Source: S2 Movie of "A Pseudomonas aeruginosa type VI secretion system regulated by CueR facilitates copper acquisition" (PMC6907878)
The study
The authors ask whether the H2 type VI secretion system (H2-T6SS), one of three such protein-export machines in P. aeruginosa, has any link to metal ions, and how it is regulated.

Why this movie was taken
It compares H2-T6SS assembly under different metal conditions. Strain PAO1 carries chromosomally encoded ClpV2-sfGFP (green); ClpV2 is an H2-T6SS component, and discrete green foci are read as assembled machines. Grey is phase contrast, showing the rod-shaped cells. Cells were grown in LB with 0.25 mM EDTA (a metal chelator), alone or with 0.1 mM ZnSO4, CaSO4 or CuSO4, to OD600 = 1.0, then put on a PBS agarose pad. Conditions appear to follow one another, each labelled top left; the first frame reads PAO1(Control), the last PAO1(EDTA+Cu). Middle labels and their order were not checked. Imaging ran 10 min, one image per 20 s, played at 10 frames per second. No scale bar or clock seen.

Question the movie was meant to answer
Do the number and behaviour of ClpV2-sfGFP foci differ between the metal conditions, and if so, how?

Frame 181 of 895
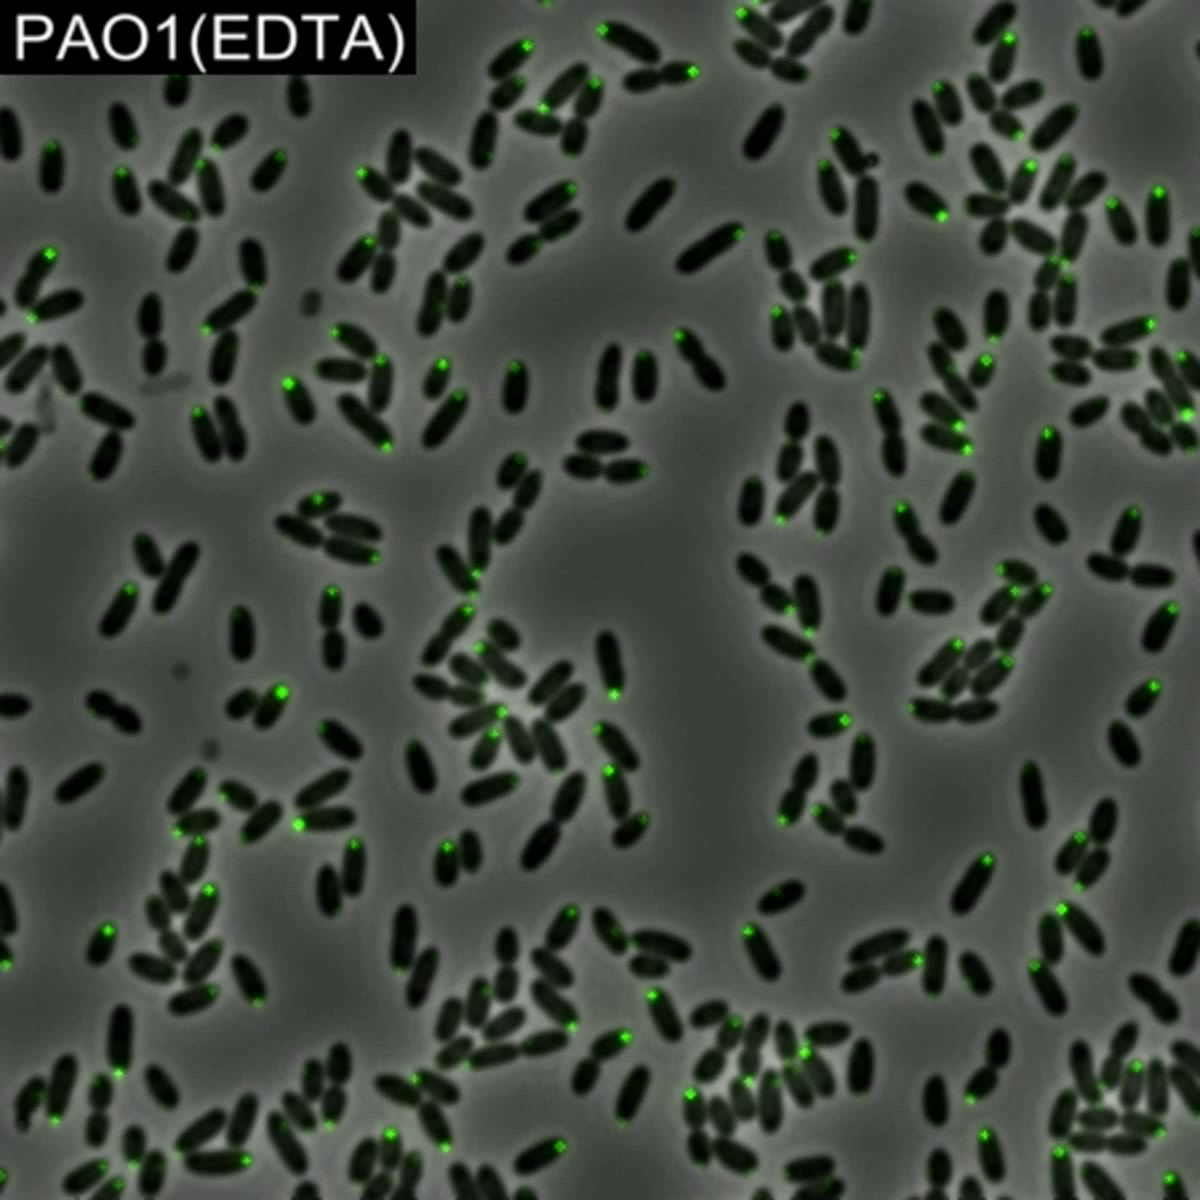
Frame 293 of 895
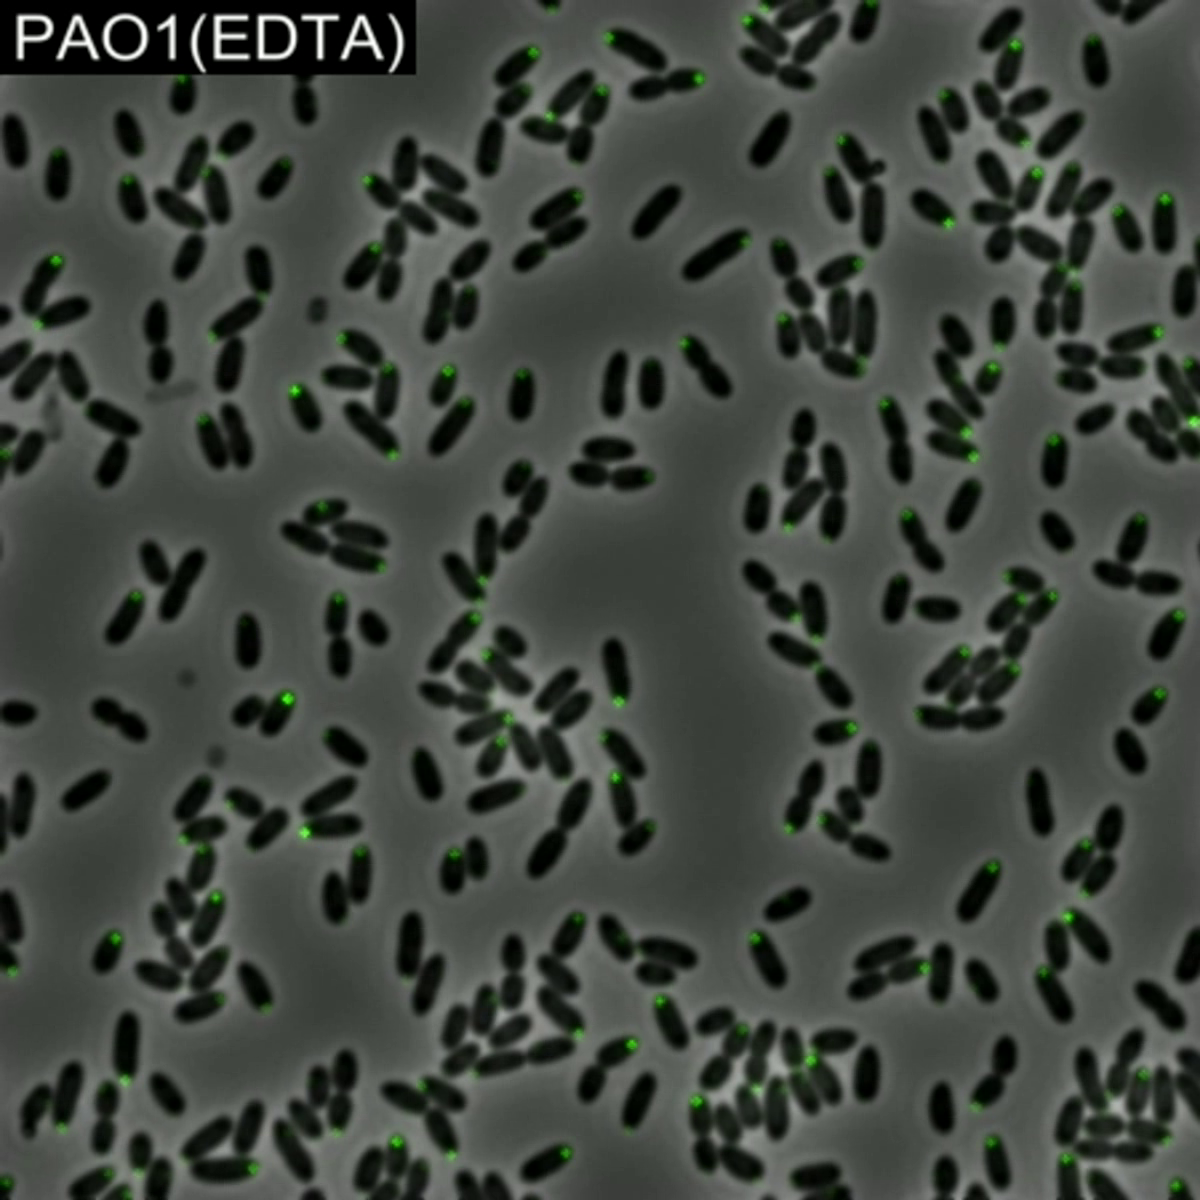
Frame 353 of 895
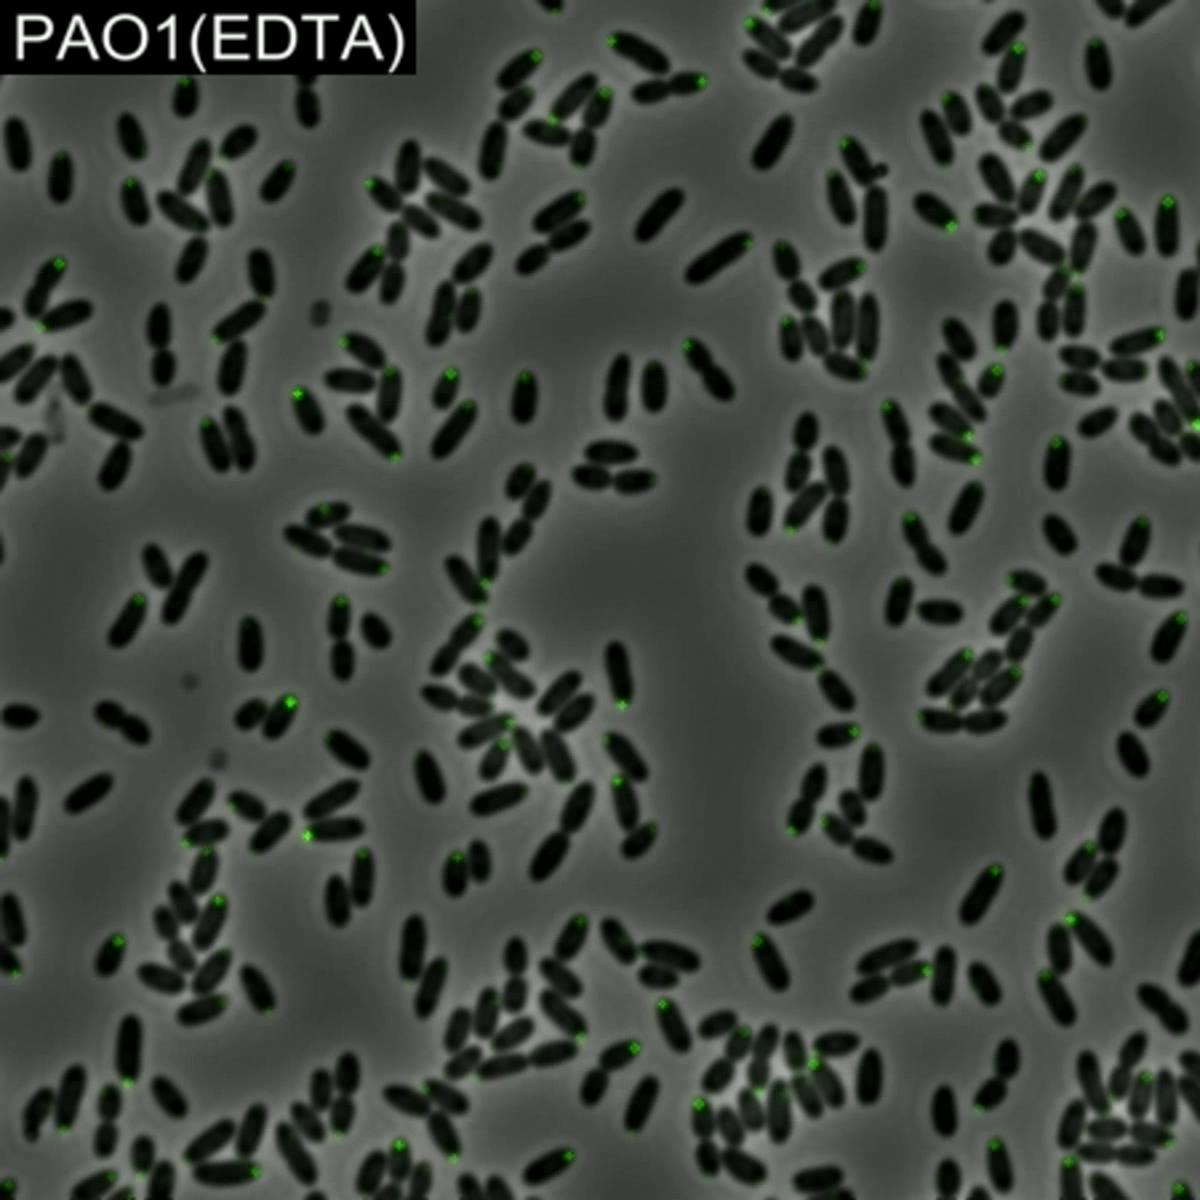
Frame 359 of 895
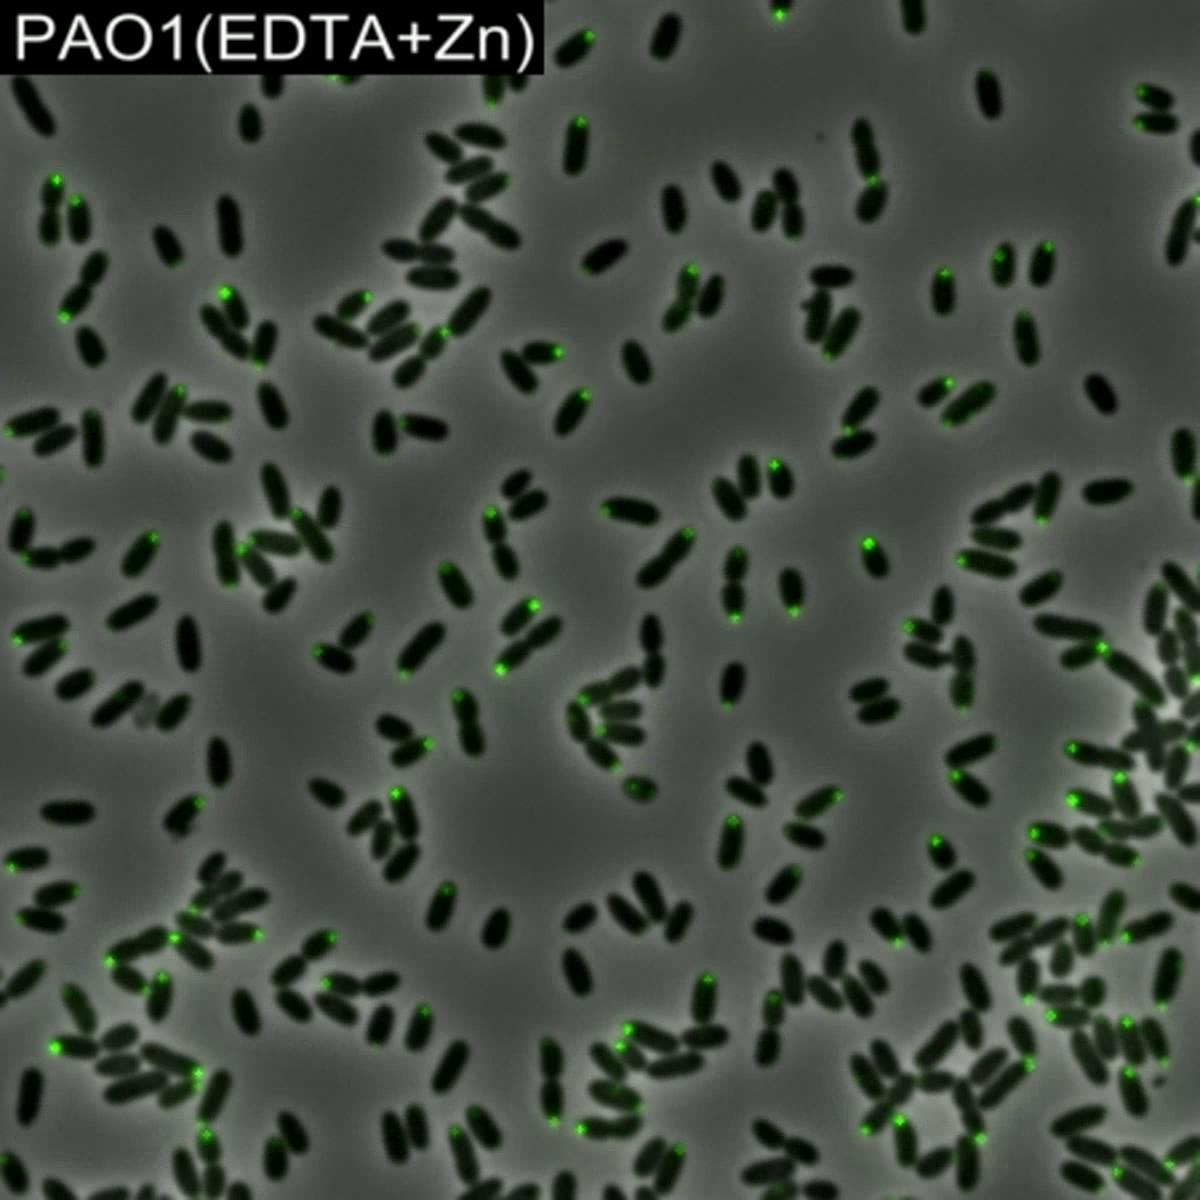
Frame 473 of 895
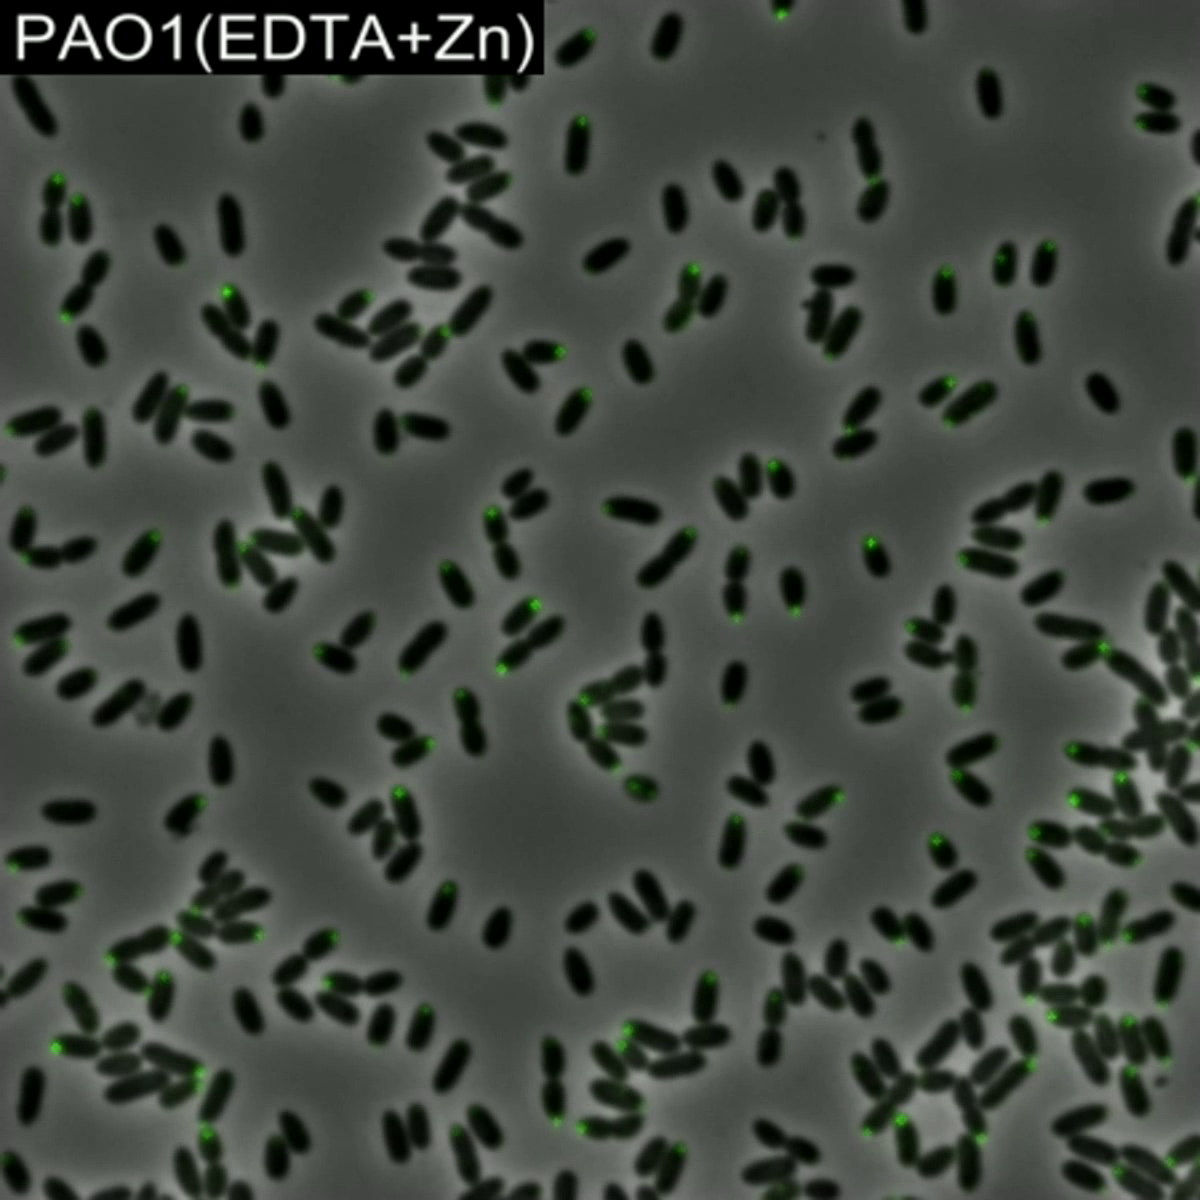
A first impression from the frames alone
H2 ClpV2 foci are parked at one pole for about ten minutes instead of cycling. In three independent fields the foci stay at the same pole of the same rod and dim together, with no clear appearance, relocation or abrupt loss. T6SS sheaths in other systems usually assemble, fire and are dismantled within seconds to a few minutes, so counting these foci as active machines is not straightforward. They could be stalled or slowly recycled contracted sheaths on an energy-poor PBS pad, a fixed site that refires faster than the 20 s interval, or inert polar clusters of the fusion. Which of these holds decides whether the EDTA response means more secretion or only more ClpV2.

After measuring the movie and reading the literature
Polar "secretion machine" spots barely change for ten minutes
In three fields of copper-starved Pseudomonas, 351 of 353 glowing spots taken as working H2 secretion machines stayed at the same place for about ten minutes and only faded, so counting spots does not show that the machines are firing.

What the foci are cannot be tested here: no H2 structural deletion, sheath label or fast imaging is available. What they do can be measured.

The H2 type VI machine is expected to extend a sheath, contract it, and have the contracted sheath dismantled by ClpV2. A ClpV2 spot is therefore read as a recent firing event. Across one EDTA, one EDTA+Zn and one EDTA+Ca field I followed 353 foci; 351 stayed in place above 40% of bleach-corrected starting brightness in all 30 images. None dropped abruptly and none appeared. The detectors recovered all planted losses and flashes in these fields. Foci are 91-98% polar, one per matched cell. They lose about half their brightness in step, as bleaching would produce; that cause is inferred. Against this, peak counts at a fixed threshold fall by about a quarter, and the dimmest peaks were not tracked.

In S1, 149 of 156 delta-retS foci persist. In S3, 111 of 125 delta-cueR foci persist, but only 44% are polar and a minority change, so the fusion can show change, although this is a weak dynamic control. The S1 EDTA clip is the S2 acquisition shifted and adds no evidence.

A machine alternating between ClpV-bound and free states should be missing from some images; only 2 of 10,590 observations fell below half of expected. Either occupancy is nearly total or the body does not cycle. H2 sheaths can wait extended for over ten minutes, so slow H2 dynamics are known and the reader's comparison with fast systems is too broad. Yet ClpV is reported on contracted sheaths. In Burkholderia, polar ClpV-5 foci form without the T6SS-5 apparatus, so an inert cluster is credible; a stalled sheath on a PBS pad is equally so. A later H2 study removed ClpV2 tracks over two minutes before counting; 352 of 353 foci here would be discarded.

The source paper counts foci as "T6SS activated" and shows ClpV2-sfGFP protein rising with EDTA. Its secretion and killing assays support H2 function separately, so its main conclusion is not overturned; the step from focus number to firing is unsupported by these movies. Old-pole inheritance disappeared once unseparated cells were removed.

Observation confirmed; the counting warning is supported; the mechanism is open. New here is only the measured lifetime. The decisive test is ClpV2-sfGFP in an H2 structural deletion, with a sheath label and fast imaging on LB and PBS pads.

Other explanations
(1) Site refiring faster than 20 s, or many machines per pole averaging out. For: 20 s sampling cannot exclude it. Against: CV about 5% would need near-total occupancy or many unsynchronised machines. About 10%.
(2) Extended, loaded H2 sheaths waiting to fire. For: H2 sheaths labelled with TssB2 can stay extended >10 min. Against: ClpV is reported to bind contracted sheaths. About 8%.
(3) Energy-poor PBS pad stops cycling. For: washed cells on PBS agarose at room temperature; dynamic H2 was reported on LB agarose at 30 C. Against: delta-cueR on the same stated pad shows some change. This is a cause of stalling, not a separate structure; untested.
(4) Image artefact (held frames, focus, compression). Against: images change at nearly every 6-frame step, foci follow the drift, and other segments show changing spots. Compression hiding small changes is untested. About 2%.
(5) Fading as disassembly rather than bleaching. For: fixed-threshold peak counts fall. Against: bright foci fade together. Cytoplasmic green also falls but reaches the display floor, so it cannot give a bleach rate. About 5%.

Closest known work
Nearest, PMC11323562 (opened, passages): P. aeruginosa H2 on LB agarose; dynamic TssB2 sheaths; ClpV2-mNG foci used as contraction events; tracks >2 min excluded from counts. Same: H2, ClpV2 fusion, delta-retS. Differs: nutrient pad, dynamic foci; passages read do not say what the long tracks are.
PMC6394029 (opened): Burkholderia ClpV-5-sfGFP, polar, described as less dynamic than ClpV-1; polar foci remain when the T6SS-5 cluster is deleted. Same: polar ClpV spots need not be machines. Differs: organism and system; not tested for ClpV2.
PMC7896307 (opened, passages): H2 TssB2 sheaths can stay extended >10 min. Differs: sheath label, not ClpV2.
PMC11106082 (opened, passages): restates that H2 sheaths are held extended before firing.
PMC13650128 (opened, passages): nothing on ClpV-5 foci in what was returned.
PMC2957392, PMC3608069 (abstracts only): fluorescent fusions forming inclusion-like bodies.
Left as new: only the measured lifetime, 351/353 H2 ClpV2 foci lasting the full 580 s in EDTA, Zn and Ca fields.

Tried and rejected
Old-pole inheritance: end-to-end pairs seemed to put the focus at the outer pole (76 far, 3 near in EDTA/Zn/Ca). Mostly caused by constricting cells split in two; pairs with a real gap give 19 far, 9 near, kinked pairs 13 far, 11 near, not significant in any field. Dropped.
S1 EDTA as a replicate: rejected, same acquisition. S1 and S2 control and Cu crops gave no clear match (correlation 0.13-0.15); independence of those acquisitions is not established.
S3 delta-cueR as a clean dynamic control: only partial. 111/125 foci persist and half-brightness flashes were recovered 13/60. The clearest moving spot could be a drifting particle. In delta-retS at least one apparent appearance is a cell that moved.
Cytoplasmic bleach rate: reaches the display floor. Exchange rate: not measurable with whole-field illumination.
First tracking script returned nothing; rerun as a check.

